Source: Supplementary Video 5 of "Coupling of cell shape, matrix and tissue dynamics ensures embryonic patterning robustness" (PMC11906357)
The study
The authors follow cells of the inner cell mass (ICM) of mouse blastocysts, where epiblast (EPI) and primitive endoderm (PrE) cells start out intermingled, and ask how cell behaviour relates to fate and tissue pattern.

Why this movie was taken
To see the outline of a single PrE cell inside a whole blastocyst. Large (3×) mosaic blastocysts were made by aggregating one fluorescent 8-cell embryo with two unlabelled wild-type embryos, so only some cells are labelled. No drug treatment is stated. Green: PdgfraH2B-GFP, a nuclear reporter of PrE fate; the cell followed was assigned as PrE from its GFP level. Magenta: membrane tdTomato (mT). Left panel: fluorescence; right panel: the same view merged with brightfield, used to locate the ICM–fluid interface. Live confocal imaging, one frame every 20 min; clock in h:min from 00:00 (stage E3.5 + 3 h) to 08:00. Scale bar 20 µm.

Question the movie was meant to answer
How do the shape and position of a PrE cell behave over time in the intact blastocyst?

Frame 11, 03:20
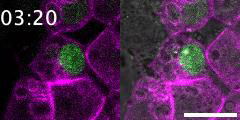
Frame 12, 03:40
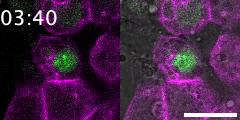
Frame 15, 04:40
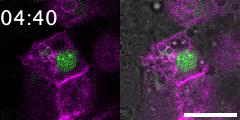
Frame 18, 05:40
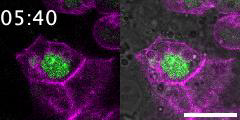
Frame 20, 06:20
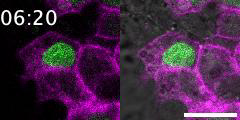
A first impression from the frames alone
Vacuole-like compartments gather on the prospective fluid side before the cell reaches the fluid. Seen: rounded mT-lined or granular compartments lie mainly on the outer side of the nucleus by 03:20-04:00, before the outer corner reaches the cavity at 04:40, and stay in the outer lobe to the end. Established: epithelial cells often concentrate apical endocytic compartments, and mature endoderm is strongly endocytic. Inference: organelle polarity may precede surface contact and mark the future apical side. The compartments could instead simply fill the larger cytoplasmic volume opposite an eccentric nucleus.

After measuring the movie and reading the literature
Vesicles lie in front of an off-centre nucleus
In one migrating primitive-endoderm cell of a mouse blastocyst, round compartments lie mostly on the side facing the fluid, but the nucleus sits at the back, and this film cannot show that they are more concentrated there than the available space predicts.

What cannot be decided comes first. The movie gives one cell, one slice per time and no organelle marker, so three-dimensional enrichment, compartment identity and repetition in another embryo are untested. My automatic detector is also weak: six synthetic outer bodies per frame were found in only 3 of 10 runs. Its negative result (shift +0.17 um, p 0.28) is therefore not decisive.

The bodies themselves are real. Subtracting the fluorescence panel from the merged panel recovers brightfield, where rings and dark-centred bodies lie left and upper-left of the nucleus at 03:20-04:40. In frames 11-15, 16 of 16 hand-marked bodies are on the cavity side. But 13 of 14 are already there in frames 5-10, so gathering by 03:20 is not shown, and only 23 of 32 are there in frames 17-25, so they do not all stay. The authors' cavity line puts the protrusion near the fluid at 04:40, with a gap still drawn at 05:20.

Geometry explains much of this. In frames 4-15 the nucleus sits 2-4 um rearward and 80-100% of slice cytoplasm is outer. Against a loose cytoplasm mask, 52 of 62 marks exceed the 45.9 expected (p 0.044), and one axis choice gives p 0.004. When bodies must fit between nucleus and membrane, 50.7-52.1 are expected and the excess disappears (p 0.35-0.63). The marks are mine, unblinded and repeated over time. Internal mT rises outward in 11 of 14 frames from frame 11, which geometry alone does not explain; a juxtanuclear Golgi or recycling patch might. I favour geometry at about 60%, with true polarity at about 25%.

Video 3, the same embryo, shows one further GFP-positive inside cell with vacuoles left/upper-left of its nucleus; Video 4 shows one EPI cell with a large ring on the opposite side. Neither is replication.

The paper's figures print this cell (Fig. 3b) without comment on the compartments, and report the polarity concept through aPKC in inside PrE cells (Fig. 4b-f). Extended Data Fig. 4 tests aPKC inhibition on shape, not organelles. In the literature, Cubilin is punctate around the nucleus at E3.5 and apical vacuoles belong to later endoderm, while Dab2-dependent endocytosis is already linked to PrE positioning. What remains new is a description of one cell. LAMP1/RAB11 with aPKC in 3D, normalised to cytoplasm in several inside cells, would decide.

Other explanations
(a) True forward organelle polarity before contact (about 25%). For: the loose-mask and +30 deg results, outward mT in 11 of 14 frames from frame 11, and aPKC already surface-facing in inside PrE cells (Fig. 4d-f). Against: no excess under the fit-corrected null, dependence on axis, 9 of 32 late marks not outer; Cubilin is punctate around the nucleus at E3.5.
(b) A juxtanuclear Golgi/recycling patch: bright mT at the lower left of the nucleus in frames 11-13; may account for the mT skew and is compatible with either view. No marker.
(c) Engulfed debris (about 5% for the small bodies; more plausible for large mT rings in neighbours). Engulfment is known in mouse blastocysts, but uptake was not seen in this cell.
(d) Unlabelled neighbours or other planes overlapping in brightfield (about 10%): unlabelled vesicle-rich material lies between cell and cavity; brightfield is not optically sectioned.

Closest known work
Nearest: PMC11906357 (source, passages and figures opened): cortical aPKC polarised toward the surface in inside PrE cells, position-independent. Left as new: only the live position of compartments and a rearward nucleus in 1 cell.
PMC6629654 (opened in passages): large apical LAMP1 vacuoles in visceral endoderm; Cubilin punctate around the nucleus at E3.5 and subapical in PrE later; fixed tissue, suggests polarisation comes later.
PMC3924344 (opened in passages): Dab2 loss leaves PrE cells inside the ICM; directional endocytic transport proposed for apical polarity; no live vesicle imaging in passages read.
PMC6912163 (opened in passages): cytoplasmic vesicles secreted at early lumen formation, not in sorting PrE cells.
PMC8085119 (opened in passages): blastomeres engulf apoptotic cells.
PMC8481250 (abstract only): V-ATPase needed for visceral endoderm polarity.

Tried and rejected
Half-cell density ratio: inner cytoplasm nearly absent in frames 6-11. Brightfield local SD ratio 0.82-1.45 with no consistent sign. Automatic blob shift as decisive evidence: withdrawn after the injection test showed low power; the earlier placed-point control tested only the statistic. Blob threshold 20: too few points. Loose-mask hand-mark excess (p 0.044) not taken as proof because it allows body centres in strips too narrow for a body; reported all the same. Gathering over time: confounded by focus. Video 3 as independent embryo: rejected. Searches 19, 20, 21, 27, 28, 29, 36 found no report of organelle polarity in PrE cells before contact.

